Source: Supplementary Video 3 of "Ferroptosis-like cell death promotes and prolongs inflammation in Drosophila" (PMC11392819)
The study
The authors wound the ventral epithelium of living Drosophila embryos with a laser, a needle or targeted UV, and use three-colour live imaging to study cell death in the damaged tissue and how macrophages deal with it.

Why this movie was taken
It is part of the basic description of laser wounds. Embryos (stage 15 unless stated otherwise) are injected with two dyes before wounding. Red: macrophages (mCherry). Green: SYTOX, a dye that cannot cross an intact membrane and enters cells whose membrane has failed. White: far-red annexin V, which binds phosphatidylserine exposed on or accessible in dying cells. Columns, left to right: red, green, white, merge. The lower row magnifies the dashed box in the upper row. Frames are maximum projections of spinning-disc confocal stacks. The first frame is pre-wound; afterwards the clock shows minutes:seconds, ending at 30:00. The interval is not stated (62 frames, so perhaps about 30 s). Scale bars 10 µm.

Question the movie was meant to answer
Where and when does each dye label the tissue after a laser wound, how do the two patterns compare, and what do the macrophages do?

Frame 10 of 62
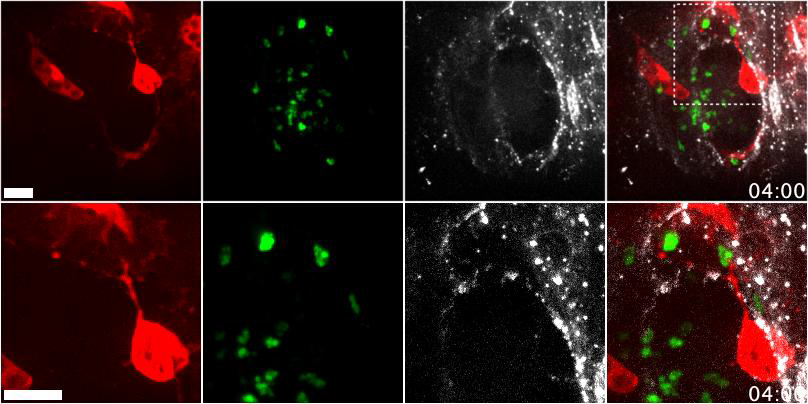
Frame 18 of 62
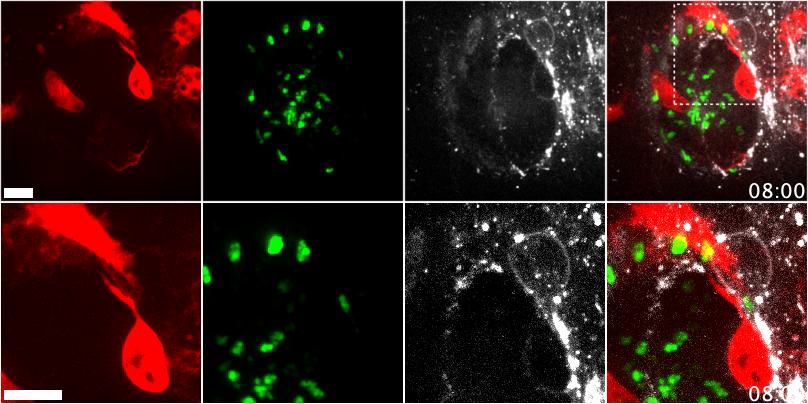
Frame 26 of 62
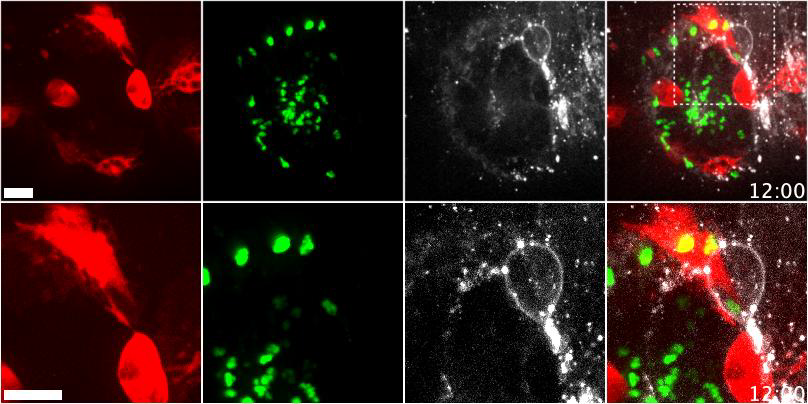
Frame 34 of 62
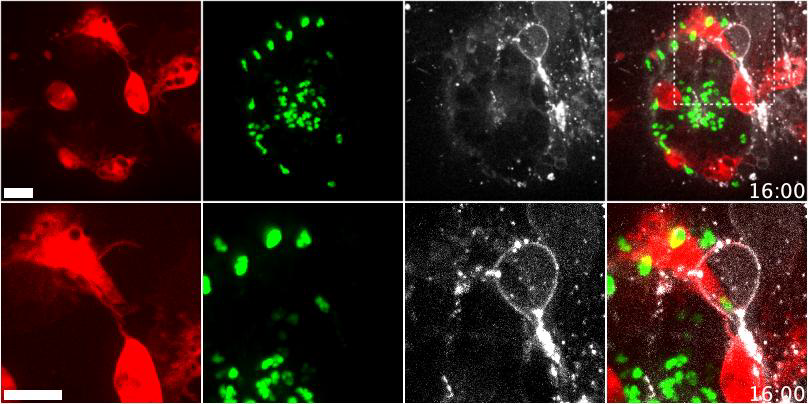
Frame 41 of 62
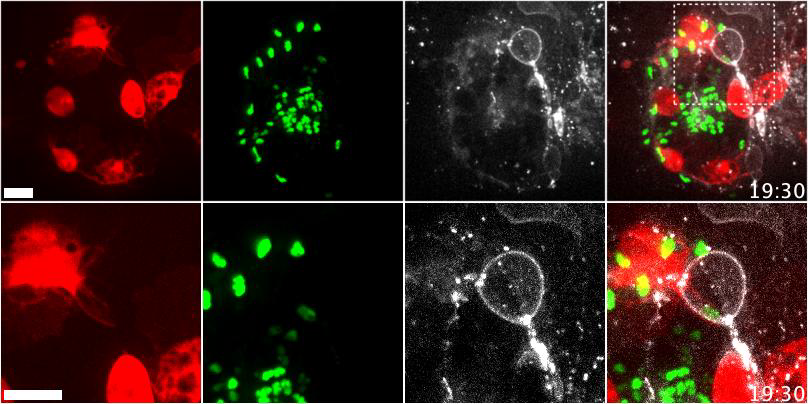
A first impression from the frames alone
The balloon inflates after its apparent nucleus has already taken up SYTOX, then keeps a smooth shape for about 20 min. Seen: a dim, elongated SYTOX nucleus beside the upper margin is visible by about 2:30. It can be followed to the foot of the balloon, which appears at 5:30-6:30, and then lies inside the balloon's lower end. The nucleus stays much dimmer than neighbouring margin nuclei throughout. Known: a wide membrane tear should dissipate the osmotic gradient, whereas small pores can pass a small dye, retain macromolecules and drive colloid-osmotic swelling. Inference: this cell may have a small or partly resealed lesion rather than an open rupture, so SYTOX entry need not mark the end of membrane mechanics in a wound-edge cell. Alternatively, the balloon is a sealed bleb projected over an unrelated nucleus.

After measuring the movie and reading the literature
Wound-edge cell visibly balloons after dye leaks in
In one cell at a fly-embryo wound, a small "dead-cell" dye reached the nucleus about two minutes before a visible balloon formed, and the balloon then lasted to the end of the movie; the authors already show this cell and already propose osmotic swelling.

Limits first. This is one wound cell, seen only in projection. No z-stack, sized dextran, membrane marker or osmotic test exists for it, so cause is untested. The other balloons in the movie do not repeat it: at least two at lower right hold no stained nucleus, and the visible part of the top-edge balloon shows none either. That makes 1 of about 4.

Seen. A nucleus on the upper wound edge is blank through frame 3, takes up SYTOX from 1:00 and brightens steadily. Beside it an annexin-dark disc is hinted at by 3:00, clear by 3:30-4:00, and grows from about 12-14 to 24-27 px in radius by 5:00. This is earlier than the first reader's 5:30-6:30, so dye leads the visible balloon by about 2-2.5 min. The balloon is round from 9:00 to 20:00, deforms beside a macrophage at 20:30-22:00, and stays a closed oval to 30:00. The nucleus starts just outside the fitted rim, lies inside from about 9:30 and largely stays there, while a neighbour stays outside.

Repeats. The isolated UV cell of Video 4 shows the same order. The organoid of Video 6 shows the reverse, swelling before SYTOX. That is 1 of 2 other movies with both dyes.

Interpretation. A membrane leaky to small solutes but not to macromolecules is a fair inference: PEG3350 blocks swelling and both labels in the authors' UV cells, and PEG1450 does so partly. But the authors' own plot shows the apical area of UV-hit cells expanding by 1-2 min, as early as dye entry, and PEG blocking SYTOX points the same way. So only the visible balloon, not the start of swelling, can be said to follow the dye. The dark interior hints at annexin exclusion but may be displaced surface haze. Dimness does not report lesion size: another nucleus filled equally slowly with no balloon of its own seen, and the UV nucleus is bright inside an intact balloon. Nothing supports resealing. A bleb over an unrelated nucleus remains possible, at about 25%.

Source and literature. The balloon is the arrowed cell of Fig. 1d. Extended Data Fig. 3a says that edge cells carry both dyes before they balloon, and Fig. 5c plots how long UV corpses stay intact. Dye-then-swelling is described in pyroptotic macrophages (PMC5682879), swelling-then-dye in ferroptotic ones (PMC10987646), and ferroptotic pores with PEG protection in PMC8167089. What is left as new is a lag of about 2 min in one wound cell. The finding is real, and essentially already in the source paper.

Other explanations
(1) Sealed or anucleate bleb projected over an unrelated nucleus: about 25%, raised. For: balloons without a stained nucleus occur here (at least 2) and in Video 4 (2 of 3); the nucleus starts 13-15 px outside the rim; no z data. Against: the nucleus sits in the tapered foot, enters and stays; Fig. 1d arrows this balloon as double-labelled; Extended Data Fig. 1c shows that corpses stay tethered by a foot.

(2) Swelling begins with or before dye entry but is not yet visible as a balloon: about 50%, compatible with the best explanation. For: Extended Data Fig. 1d, PEG blocking SYTOX, organoid order. Against: the measured disc grows mostly after 3:00.

(3) Dimness reports a small lesion: about 15%. Against: nbr3 filled equally slowly to about 5:00 (48 and 66 against 48 and 65) with no balloon of its own seen and later became bright; the UV nucleus is bright (about 250 on its own display scale) inside an intact balloon. Depth or chromatin fits equally well.

(4) Partial rupture at 20:30-22:00: possible. The annexin interior/rim ratio rises from about 0.28 to 0.5 as area dips, but focus or tilt under macrophage pull would do the same.

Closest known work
Nearest: PMC11392819 (source, opened): same balloon, dye labelling before ballooning, osmotic mechanism. Left as new: only a lag of about 2 min in one wound cell. PMC5682879 (opened in passages): pyroptotic macrophages take up Sytox Blue and then swell, with lysis separable; same order, different death mode. PMC8167089 (opened in passages): ferroptotic nanopores, PEG protection and ESCRT-III repair in cultured cells. PMC10987646 (opened in passages): ferroptotic macrophages swell first, then admit small dyes through NINJ1 lesions; opposite order. PMC10657445 (opened in passages): swelling activates NINJ1; PEG4000 but not PEG400 protects. PMC8476025 (opened in passages): zones of membrane damage around laser wounds in flies; no balloons in the passages read.

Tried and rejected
Annexin haze inside against outside as a macromolecule probe: suggestive early, confounded later by the balloon's own membrane and falling background. Dimness as a pore-size readout: rejected through nbr3 and the UV nucleus. Other balloons in the same movie as repeats: they do not repeat the finding, no stained nucleus inside. Top-edge balloon: cut by the field, not a clean test. Early halt of SYTOX as resealing: not seen. Video 9 as a SYTOX repeat: no annexin, at low magnification, not testable.

